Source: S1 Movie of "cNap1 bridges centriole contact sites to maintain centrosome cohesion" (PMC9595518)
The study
In interphase, the two mature centrioles of a human cell can associate as a single centrosome, which is called centrosome cohesion. The author uses live imaging, expansion microscopy and ectopic tethering to study the centriole protein cNap1 (CEP250) and its part in this process.

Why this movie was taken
It is part of the basic description of cNap1 in living, otherwise untreated cells. U2OS cells were genome-edited so that all cNap1 copies carry the red fluorescent protein mScarlet-I at the C-terminus, at endogenous level. The signal, shown in greyscale, reports cNap1, which is concentrated at the proximal ends of centrioles; other structures are not labelled. Single panel, a single slice of a z-stack, Airyscan confocal, 1 min between frames, 30 frames, total time given as 30 min. Because one slice is shown, movement in depth may change apparent brightness. Scale bar 1 µm; no clock is printed.

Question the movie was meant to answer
How does the cNap1 signal at the centrosome behave over minutes, in position, spacing and shape?

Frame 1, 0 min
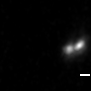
This interphase U2OS cell is holding its two mature centrioles together as one centrosome, the main microtubule-organising centre. cNap1 sits in a ring at each centriole's proximal end, and in other work it anchors rootletin filaments that interlink to form a flexible tether (PMC9597181). Before mitosis, Nek2 kinase is known to displace cNap1 and the linker so that the centrosomes can separate. Pericentriolar material and microtubule motors also influence spacing. Because every cNap1 copy carries mScarlet-I at endogenous level, the movie can test whether this anchor is static or whether the pair moves, stretches and changes shape over minutes. The centriole barrels, rootletin and microtubules are unlabelled.

At the start, cNap1 is concentrated at two adjacent sites about 1.1 µm apart, most simply read as the proximal ends of a cohered centriole pair. One site is dimmer and rounder; its neighbour is brighter and drawn out diagonally. The elongation may reflect the tilt of the proximal end or cNap1 along linker material, but cNap1 sites in other cells of this study are mostly drawn out along a similar diagonal whatever the pair's axis, so directional blur probably contributes. The brightness difference may mean unequal cNap1 or different depths in this single slice. Faint signal around the pair does not demonstrate a physical bridge.

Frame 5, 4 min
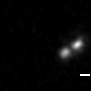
The cNap1-marked centriole pair moves as a unit, but its two members are not rigidly fixed to each other. Both sites shift together by about 0.6 µm in the first minute and come back near their starting place by 3 min, which could be centrosome movement in the cytoplasm or drift of the cell. Their spacing stays between 1.0 and 1.2 µm, closest at 2 min, then widens to about 1.5 µm between 3 and 4 min. The dimmer site moves away by 0.5 µm while the brighter one moves 0.35 µm mostly sideways, which tilts the pair's axis by about 10°. Drift cannot explain this relative motion. Microtubule motors probably pull unequally on the two centrioles while a compliant linker gives, though rotation in depth could also alter the projected spacing. One widening does not show that cohesion is lost.

The dimmer site's peak nearly matches its partner's at 3 min, then fades again, so focal depth probably contributes to the brightness difference. Summed over its whole area, however, it stays weaker in every frame, so it may also hold somewhat less cNap1. Each site changes outline but remains compact.

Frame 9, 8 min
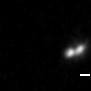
The centriole pair closes up again, so the stretch at 4 min was reversible and the two behave as one centrosome. Spacing falls from about 1.5 to 1.1 µm within one minute because the dimmer cNap1 site moves nearly 0.8 µm toward its partner, while the partner itself shifts by only 0.3 µm and not toward it. Spacing then stays near 1 µm through 8 min. Such a quick return followed by a stable spacing fits an elastic linker recoiling once a pull eases. Motors could look the same, for example KIFC3, which in other work draws interphase centrosomes together by cross-linking their microtubules (PMC9597181), and so could rotation in depth.

The pair keeps swivelling by roughly 5 to 20° a minute, and from 6 to 8 min both sites travel together by about 0.8 µm, as a coupled unit or with cell drift. The dimmer site briefly looks two-lobed at 5 min, perhaps a ring-like proximal end seen obliquely or movement during the scan, and is compact again by 6 min. Its peak matches its partner's by 8 min, as a change of focus would allow, but its total signal remains about a fifth lower, so modestly unequal cNap1 is not excluded. The signal joining the sites is no more than overlapping blur would give.

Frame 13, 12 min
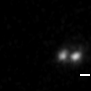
The cohered pair goes through another squeeze and stretch, so variable spacing looks like its normal behaviour. The two cNap1 sites close to between 0.7 and 0.9 µm at 9 min, their tightest so far, return to about 1 µm at 10 and 11 min, then part to roughly 1.3 µm by 12 min. In that last minute both centrioles move nearly half a micrometre, in directions about 40° apart. Unequal motor pulling on a slack or compliant linker would explain this, though tilting in depth could contribute.

Both sites become lobed at 9 and 10 min, and by 12 min they are compact again. Probably the ring-like proximal ends are turning, or cNap1 is unevenly distributed around them. At 11 min a small extra peak lies between the sites, next to one of them. It exceeds what overlap of two blurred sites would give, so it is perhaps cNap1 on linker material or part of one tilted end; it is gone when they part. One site dims at 12 min while its partner keeps its brightness, most simply because one end leaves focus.

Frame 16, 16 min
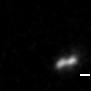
The centriole pair stays cohered and settles back toward its usual spacing, but by 16 min the cNap1 signal nearly links the two sites. They draw in from about 1.3 to 1.2 µm by 13 min and to 1.1 µm by 16 min, while the pair shifts roughly 0.4 µm one way, partly back, and then half a micrometre off again. Steady spacing shows coupled motion or shared cell drift. The pair's axis still rocks by 10 to 16° each minute, which drift cannot produce, so the two centrioles continue to move relative to each other.

The linking signal is much stronger at 16 min than at 13 or 14 min. The small closing and the turn of the axis account for only part of this, because the signal between the sites exceeds what two overlapping sites of their usual shape would give. cNap1 may extend between the proximal ends, perhaps with linker material, or the ends may have tilted so their cNap1 faces across the gap, or the slice may now cut through the junction. The brighter site is rounder at 14 min and drawn out at 16 min, while its partner stays elongated throughout, which suggests that one end reorients more, though movement during scanning could contribute.

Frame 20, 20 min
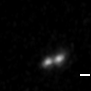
The cohered centrioles now travel as a tightly coupled pair. The two cNap1 sites hold 1.1 to 1.2 µm spacing throughout, with none of the 1.3 to 1.5 µm stretches seen earlier. The pair barely moves until 17 min, then takes steps of roughly 0.6, 1 and 0.6 µm in changing directions, while its axis swivels by about 15° up to 19 min and turns most of the way back by 20 min. Microtubule forces acting on the whole centrosome probably drive this, with the linker keeping the partners together, but cell drift would also move both sites equally, though not turn them.

The linking signal weakens by 17 min, stays at that level through 19 min, and dips further at 20 min. By 18 min it is again no more than two overlapping sites would give, so the strong link at 16 min was brief: a tilt, a focal shift or a short-lived extension of cNap1, and not a lasting bridge. Both sites stay elongated along nearly the same diagonal even as travel and the pair's axis change direction. That rules against stretching by travel, and a direction shared so constantly is probably largely blur in the image, so it says little about how the proximal ends are turned.

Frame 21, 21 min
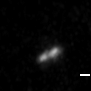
The centrosome moves again as one cohered unit, and its two centrioles swivel without parting. Both cNap1 sites travel in roughly the same direction, by about 0.6 and 0.8 µm, and the slightly larger step of one turns the pair's axis by about 10°. Spacing stays at 1.2 µm. Microtubule forces on the whole centrosome, with a compliant linker between the partners, would explain this, though cell drift could supply the shared part of the movement but not the swivel.

Both sites lose some peak brightness. The brighter one becomes slightly longer and broader, while its partner keeps its shape, and they remain nearly parallel along the usual diagonal. Their long axes lie almost across the direction of travel, which further weakens smearing by that movement as the cause. A small focal shift or tilt of one proximal end would be enough to explain the dimming. The dip between the sites is shallower but persists. The turn has brought the pair's axis closer to the diagonal along which both sites are elongated, and overlap alone then predicts a dip of this depth, so no cNap1 bridge is shown.

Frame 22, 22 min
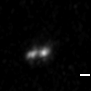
The centrosome makes one of its longest steps so far, and its two centrioles stay together while each changes appearance on its own. Both cNap1 sites travel about 1 to 1.15 µm in similar directions, yet spacing stays near 1.2 µm. The pair's axis swivels by 15 to 20°, about twice the turn of the previous minute and the opposite way. Motors pulling on the centrosome's microtubules could drive both movements, with the linker probably holding the partners together. Cell drift could supply the shared travel, but not the swivel.

The two proximal ends no longer look alike: one site becomes compact and brighter, while its partner stays elongated, with two faint lobes. Because both moved almost equally, smearing during the scan explains this poorly. More likely the centrioles tilted independently, with focal depth contributing to the brightness difference. The dip between them deepens at unchanged spacing as the pair's axis turns away from the diagonal along which the sites are elongated, which supports overlap of elongated sites, rather than a lasting cNap1 bridge, at 21 min.

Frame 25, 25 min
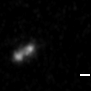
The cohered centriole pair swivels sharply and stays close, and begins to widen only in the last minute. Its axis turns by about 27° within one minute, a further 10° by 24 min, then partly back, which is relative motion that cell drift cannot give. The centres of the cNap1 sites stay 1.1 to 1.2 µm apart through 24 min and reach about 1.25 µm at 25 min, or 1.4 µm between their brightest points. In that minute both sites travel the same way, but the leading one goes about 1 µm and its partner about 0.8 µm. Motors probably pull harder on the leading centriole while a compliant linker yields and its partner follows, though tilt in depth could alter the apparent spacing.

A narrow link appears at 23 min and persists, becoming broader and uneven by 25 min. The swivel has brought the pair's axis close to the diagonal along which both sites are elongated, so their blurred ends meet in the gap. The signal there is no stronger than this overlap would give, unlike at 16 min, so a cNap1 bridge is not needed, although a little cNap1 on linker material cannot be excluded. One site brightens markedly at 24 min and fades by 25 min while its total signal hardly changes, most simply because it comes into sharper focus and leaves it again.

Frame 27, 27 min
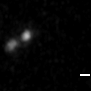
The centriole pair stretches to its widest spacing so far while its members still travel together, so it is now near the limit at which cohesion is usually recognised. By 26 min the leading cNap1 site has moved about 0.6 µm and its partner 0.4 µm in almost the same direction, widening the gap to roughly 1.4 to 1.5 µm. Between 26 and 27 min they turn onto a new course, and the brighter site travels about 1.35 µm against 1.2 µm for its partner, opening the gap to about 1.7 µm. The pair's axis hardly turns. Unequal motor pulling along a compliant linker would explain this, though tilt in depth could add to it. In other work pairs under 2 µm count as cohered (PMC4441491), but in another study rootletin roots were generally seen linked only below about 1.5 µm and came apart when centrioles split transiently (PMC5918241). Shared travel fits an intact linker, but microtubules or cell movement could also carry both.

The link at 25 min gives way to a clear gap by 26 min as the sites part, as expected if it was mostly overlap. The dimmer site becomes lobed, then broader and fainter at its peak with little loss of total signal, probably by tilting and defocusing.

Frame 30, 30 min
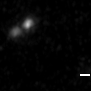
The centriole pair eases back from its widest stretch but does not return to its usual spacing. The gap stays at 1.7 µm through 28 min, closes to about 1.5 µm between 28 and 29 min, and then holds there. At first the brighter cNap1 site moves about 0.5 µm, its partner about 0.25 µm; then both travel 0.55 to 0.75 µm per minute in similar directions. The axis turns by about 10° and swings back. The pair remains near the 1.5 µm below which rootletin links are generally detected in other work (PMC5918241). The partial closing therefore fits a loaded or slack linker, but also a split pair that microtubules keep close, as happens in cells without cNap1 (PMC4441491). Changing tilt in depth could also shorten the apparent gap.

No cNap1 bridge appears. A faint extension beside the brighter site at 29 min may be cNap1 on linker material or blur, and fades by 30 min. The dimmer site sharpens briefly at 28 min and ends broad and weak, probably defocused. Over 30 minutes, cNap1 stays concentrated at two sites whose spacing varies between about 0.8 and 1.7 µm, pointing to dynamic rather than rigid cohesion.

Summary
In this interphase U2OS cell, cNap1 marks the proximal ends of two mature centrioles. In other work, cNap1 anchors rootletin filaments that tether such pairs until Nek2 displaces the linker before mitosis. Here cNap1 stays concentrated at two sites for all 30 minutes, and the pair behaves as one centrosome with loosely coupled members. Spacing starts near 1.1 µm, widens to about 1.5 µm at 4 min and recovers within a minute. It tightens to about 0.8 µm at 9 min, widens to 1.3 µm at 12 min, then holds at 1.1 to 1.2 µm through 24 min. Travel is mostly local until 17 min. The pair then makes longer steps, swivelling by up to 27° in a minute, and ends about 5.6 µm from its start. It stretches to about 1.7 µm at 27 and 28 min and stands at 1.5 µm at 29 and 30 min. Probably microtubule motors pull while a compliant linker holds, but neither is labelled.

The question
The movie answers this partly. Position and spacing are clear within the imaged plane: the cNap1 sites travel together (compare 0, 20 and 30 min), while their separation varies between about 0.8 and 1.7 µm (4 to 5, 9, 12 and 27 to 30 min). Relative motion and swivelling cannot come from cell drift, although shared travel could. Shape is less certain. Both sites are drawn out along nearly the same diagonal throughout, as cNap1 sites in other cells of this study mostly are, so much of the elongation is probably blur. Changes that affect one site alone, such as lobes or sudden sharpening (5, 22 and 24 min), are better evidence of tilt or refocusing. One site carries about a fifth less total cNap1 signal in nearly every frame, so some of the brightness difference may be real. Only one cell and one slice are shown.

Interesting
First, the centrosome changes from local wandering, averaging about 0.4 µm a minute with no preferred direction, to more directed steps averaging 0.7 µm after about 17 min. This could mean a shift in motor pulling or whole-cell migration. I am confident of the travel, not its cause. Labelling the nucleus and microtubules, then inhibiting dynein or depolymerising microtubules, would separate these.

Second, at 11 and 16 min there is more cNap1 signal between the sites than two overlapping sites would give. The link at 23 to 25 min, although striking, needs no more than overlap, because the pair's axis then lies along the diagonal of the blur. Some cNap1 may briefly extend along linker material, or a tilted end may cross the slice. My confidence is low. Fast volumetric imaging with labelled rootletin and a centriole barrel marker would test it.

Third, spacing recovers fully within a minute after 4 min, but only partly after 27 min. Rootletin roots are generally found linked only below about 1.5 µm (PMC5918241), so the later stretch may have loosened or undone the link, whereas the earlier one stayed within reach. Another study counts pairs up to 2 µm as cohered (PMC4441491). My confidence is low to moderate. Three-dimensional tracking of many pairs, with and without rootletin or microtubules, would show whether recoil depends on the linker.

